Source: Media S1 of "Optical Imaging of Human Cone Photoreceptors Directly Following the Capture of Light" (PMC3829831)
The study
The authors use adaptive optics, which corrects the eye's optical aberrations, to image individual cone photoreceptors in the living human eye at high speed while the same visible light stimulates them.

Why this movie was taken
It shows the cone mosaic about 1° below fixation in the left eye of one healthy 29-year-old man, dark-adapted for 6 minutes before each recording. There is no dye or label; grey level is 540–573 nm light reflected from the retina. The light both stimulates and images. Recordings were made at 1000 frames per second with 0.5 ms exposures, 100 frames each. The movie is a pseudo-sequence: corresponding frames of the 8 accepted recordings were registered and averaged, then cropped to pixels lit in every one. Single panel, no clock or scale bar. The file has 20 frames; which recorded frames these are is not stated. The uncropped strip was 80 pixels (about 40 µm) high.

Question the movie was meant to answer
Does the light reflected from the cone mosaic change during bright illumination after dark adaptation, and if so how, when and where?

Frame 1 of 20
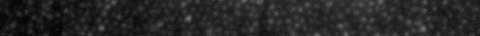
These are cone photoreceptors in a living human retina, packed side by side about 1° from fixation, where rods are sparse. Each cone's inner segment funnels light into an outer segment, a stack of membranes loaded with visual pigment. Some light reflects at the junction between the segments and at the outer segment tip, and is guided back out through the pupil, so each small bright spot here is most likely one cone. Light reaching the tip crosses the pigment twice. L and M cones absorb 540–573 nm strongly and S cones hardly at all.

Photon capture isomerises the chromophore and starts phototransduction; photoactivated pigment soon stops absorbing in this band. The experiment asks whether bleaching, or light-driven changes in outer segment structure or refractive index, alters the returning light within milliseconds.

The mosaic is now dim, with individual cones resolved and a few much brighter than their neighbours. In other work, cone pigment regenerates over a couple of minutes, so six minutes of darkness should have left it nearly full, and its absorption probably contributes to the dimness. One frame cannot prove that, because brightness also depends on illumination, which probably explains the darker end of the strip, and on each cone's reflectors and pointing.

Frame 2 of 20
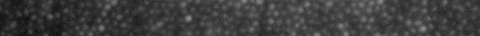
The cones now send back more light, which fits L and M cones losing visual pigment to the bright flash. As photons isomerise the chromophore, less absorbing pigment remains in the outer segments, so more light survives the double passage to the tip and back.

Nearly the whole strip brightens together, including its dim end, while the same cones stay in place and remain the brightest. A shared change therefore dominates, with no sign yet of individual cones switching on or off.

The gaps between cones brighten too, by about as much as the cones in the dimmest region. Bleaching could explain part of this, because light scattered from the pigment epithelium and choroid also crosses outer segments, and blur spreads cone light into the gaps. A rise in lamp output would look similar, so this single step favours bleaching without proving it; a continued rise that slows as pigment runs out would strengthen the case.

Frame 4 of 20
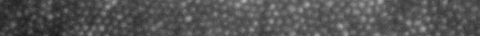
The L and M cones probably keep losing visual pigment, and the mosaic returns more light in each successive frame. Each step is now about half the first one, so the rise is already slowing though far from level. A slowing loss fits a shrinking pool of intact pigment, but a lamp still settling could do the same.

Cones now begin to differ. The conspicuous cone left of the strip's middle shared fully in the first step; it still brightens, but gains only about 40% as much as a typical cone, and less than the gaps. The two other cones that were brightest at the start lag too. Several cones in the right half brighten strongly, and a few now outshine it. A lamp change alone would favour cones that were already bright, so something differs from cone to cone: pigment content, cone type or waveguiding. S cones are natural candidates for the laggards, because their pigment hardly absorbs this light. Interference between the two ends of the outer segment is a weaker candidate: 540–573 nm light stays coherent over only a few micrometres, while outer segments reach 31–40 µm in the foveola (PMC10709802). The gaps brighten as well, so scattered or blurred light contributes.

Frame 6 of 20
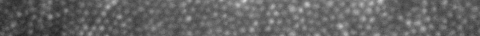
The L and M cones are probably still bleaching: the mosaic brightens by nearly a fifth over this interval, more slowly than before but with no plateau. Cones and the gaps between them gain everywhere, including at the dim end.

The conspicuous cone left of the strip's middle does share in the rise. It gains about as much as the gaps and somewhat less than most cones, so it stands out less because its neighbours gain more, not because it dims. That is what an S cone should do: its own pigment hardly bleaches in this light, so it would be lifted mainly by blurred and scattered light from its surroundings. A cone with little pigment, or with a strong reflection that bypasses the pigment, would behave the same way. The two other cones that were brightest in the dark-adapted mosaic also rise less than most. Cones keep their positions and change gradually, without abrupt switching.

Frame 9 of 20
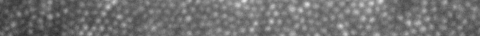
The L and M cones are probably still losing pigment. The mosaic gains about another eighth in brightness, in slowing steps. The dim end, which lagged in the earlier intervals, now gains at least as much as the brighter right half. Slower bleaching under weaker light would do that, because pigment there would be less depleted.

In the faint patch between the left quarter of the strip and the conspicuous cone, two touching cones diverge. One was the fainter of the pair at the start and now clearly outshines its neighbour; the neighbour rises by less than half as much and sinks toward the level of its surroundings. A lamp change would scale both alike, so this difference belongs to the cones. The gaining cone fits an L or M cone clearing the path to its tip reflector; the lagging one may be an S cone or hold little pigment.

The conspicuous cone still rises, by about half the typical gain and less than the gaps around it. It therefore resembles the lagging neighbour, and an S cone or a pigment-poor cone remains the simplest reading.

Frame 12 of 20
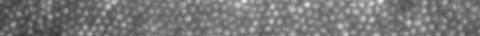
The L and M cones have probably bleached much of the pigment this light can remove quickly. The mosaic still brightens by about 6% over this interval, a change well above the flicker of single cones, but by less than half the gain of the interval before.

The dim end now gains more than the brighter right half, in its cones and in its gaps alike, although it gained less during the early rise. A lamp settling to steady output would slow everywhere on the same schedule. Bleaching should run later where fewer photons arrive per molecule, so this lag favours pigment loss, provided the dim end really receives less light. The gaps share the lag, so the light in them has probably also passed through local outer segments, or is blurred from local cones.

The conspicuous cone left of the strip's middle now gains about as much as a typical cone, so it stops falling behind; its identity stays open. No cone switches abruptly.

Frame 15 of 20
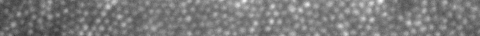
The L and M cones probably have little pigment left that this light can still remove quickly: the mosaic gains only about 3% over this interval. The gain is small but real when many cones are taken together, and it is again larger at the dim end than in the brighter right half. That continues the pattern expected if weaker light bleaches its cones later, and it is hard to explain by a lamp that merely approaches steady output.

The levelling need not mean complete bleaching. Early photoproducts can absorb a second photon and revert to intact pigment, although this probably matters less in a recording of about 100 ms than in a much briefer flash. Regeneration from the pigment epithelium cannot balance bleaching here, because it takes minutes.

Single cones now change by little more than their frame-to-frame flicker, including the conspicuous one. Every cone keeps its place, and none switches abruptly.

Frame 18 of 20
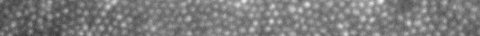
The cones are close to a steady reflecting state: the mosaic gains only about 1% and the contrast between cones and gaps no longer changes, which fits L and M cones with little quickly bleachable pigment left. What gain remains is still slightly larger at the dim end, as if the last of its pigment were leaving more slowly. Neighbouring cones there sharpen and soften at their edges from frame to frame, but keep their places.

Phototransduction and outer segment length changes probably continue unseen. In other work, phase-sensitive imaging finds a contraction of under 50 nm within about 5 ms of a flash, then an elongation of more than 100 nm over about a second (PMC13372378). Reflected intensity, averaged over eight recordings, need not reveal either.

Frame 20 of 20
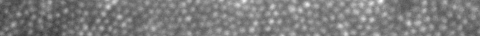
The cones hold a nearly steady reflecting state: the mosaic's overall brightness changes by under 1%, and its contrast with the gaps stays the same. In the L and M cones, the quickly bleachable pigment is probably still depleted, with no visible return toward the dark-adapted level. That is expected, because pigment regeneration takes minutes.

Across the movie, reflected light rises early over the whole mosaic, then levels off, by unequal amounts among cones and more slowly at the dim end. Pigment bleaching fits all three features best. A warming lamp could add to the shared part, especially the large first step, but by itself would neither delay the dim end nor make neighbouring cones diverge. A lamp record, or a repeat without dark adaptation, would measure its share: bleaching should give a smaller rise in already bleached cones. Averaging eight recordings also hides any cone flicker that differs between flashes, so the steady ending does not show that each cone is optically still.

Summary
Each cone's outer segment holds visual pigment and also guides light. Light reflected at its tip crosses the pigment twice, so a dark-adapted L or M cone returns little of this light. As photons isomerise pigment, absorption falls and the cone returns more.

The mosaic starts dim in frame 1 and brightens in ever smaller steps. About a quarter of the total rise comes in the first step, half by frame 4, 85–90% by frame 9 and 94% by frame 12; only 2–3% remains after frame 15. From frame 2 the rise follows one saturating exponential with a time constant of about four frames. Frame timing is not given; if the 20 frames evenly span the 100 ms recording, that is about 20 ms. The display's black level is unknown, so the roughly threefold rise in grey level is not a true reflectance ratio; in other work, complete bleaching at 543 nm nearly doubles the image intensity (PMC4684380).

Pigment bleaching best fits this time course, because the rise is slower where the strip is dimmer: about 5.7 frames at the dim end against 3.7 just right of the middle. Cones and gaps at the same place share the same pace, so this is not a display effect. Depletion of intact pigment would explain the plateau, and regeneration is too slow to contribute. Phototransduction itself is not visible here.

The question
Yes, reflected light changes. It rises along the whole strip, in cones and gaps alike, half of it by frame 4, most of the rest by frame 9, and very little after frame 15. The size of the rise differs among cones: the cone that is brightest at the start gains about three quarters of the typical amount, and by frame 9 about 20 cones, mostly in the right half, outshine it.

The movie answers "whether" and "where" clearly, "how" fairly well and "when" only partly. A lamp warming up evenly cannot by itself produce the slower rise at the dim end or the unequal gains, though it could add to the shared rise, especially the large first step. Illumination whose pattern shifted during the recording could still mimic part of this. Exact times are unknown, and averaging eight recordings could hide fast, variable flicker in single cones.

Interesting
1. Eight of 187 tracked cones, including the three brightest in frame 1, lose prominence against their surroundings. All still brighten, and after the first step they gain about as much as the gaps or slightly less, as if lifted mainly by blurred or scattered light. Their share, 4%, is close to the roughly 5% of S cones found at a similar eccentricity (PMC4684380), so they may be S cones, but cones with little pigment or with a reflection that bypasses it would look alike. Confidence is high in the difference and low to moderate in the identity. Test: classify cones by selective bleaching, then repeat at a wavelength S cones absorb.

2. The dim end brightens more slowly and is still gaining when the brighter right half has almost levelled. Weaker light there would bleach pigment more slowly. Confidence is high in the lag and moderate in the cause. Test: change the light level; the time constant should vary inversely with it, while a lamp's warm-up would not shift along the strip.

3. In the faint patch left of the conspicuous cone, two touching cones swap rank: the initially fainter one gains far more. It may hold denser pigment, or bleaching may change how well its outer segment guides light. Confidence is high in the swap and low in the cause. Test: measure each cone's bleaching curve at several pupil entry positions, and at a wavelength its pigment barely absorbs; a change there would favour waveguiding.

4. The gaps brighten along with the cones, at the same pace. Light scattered from deeper tissue may pass through bleaching outer segments, or blur may spread cone light. Confidence is high in the change and low in its source. Test: compare confocal with non-confocal imaging, with a lamp record and a pre-bleached control.

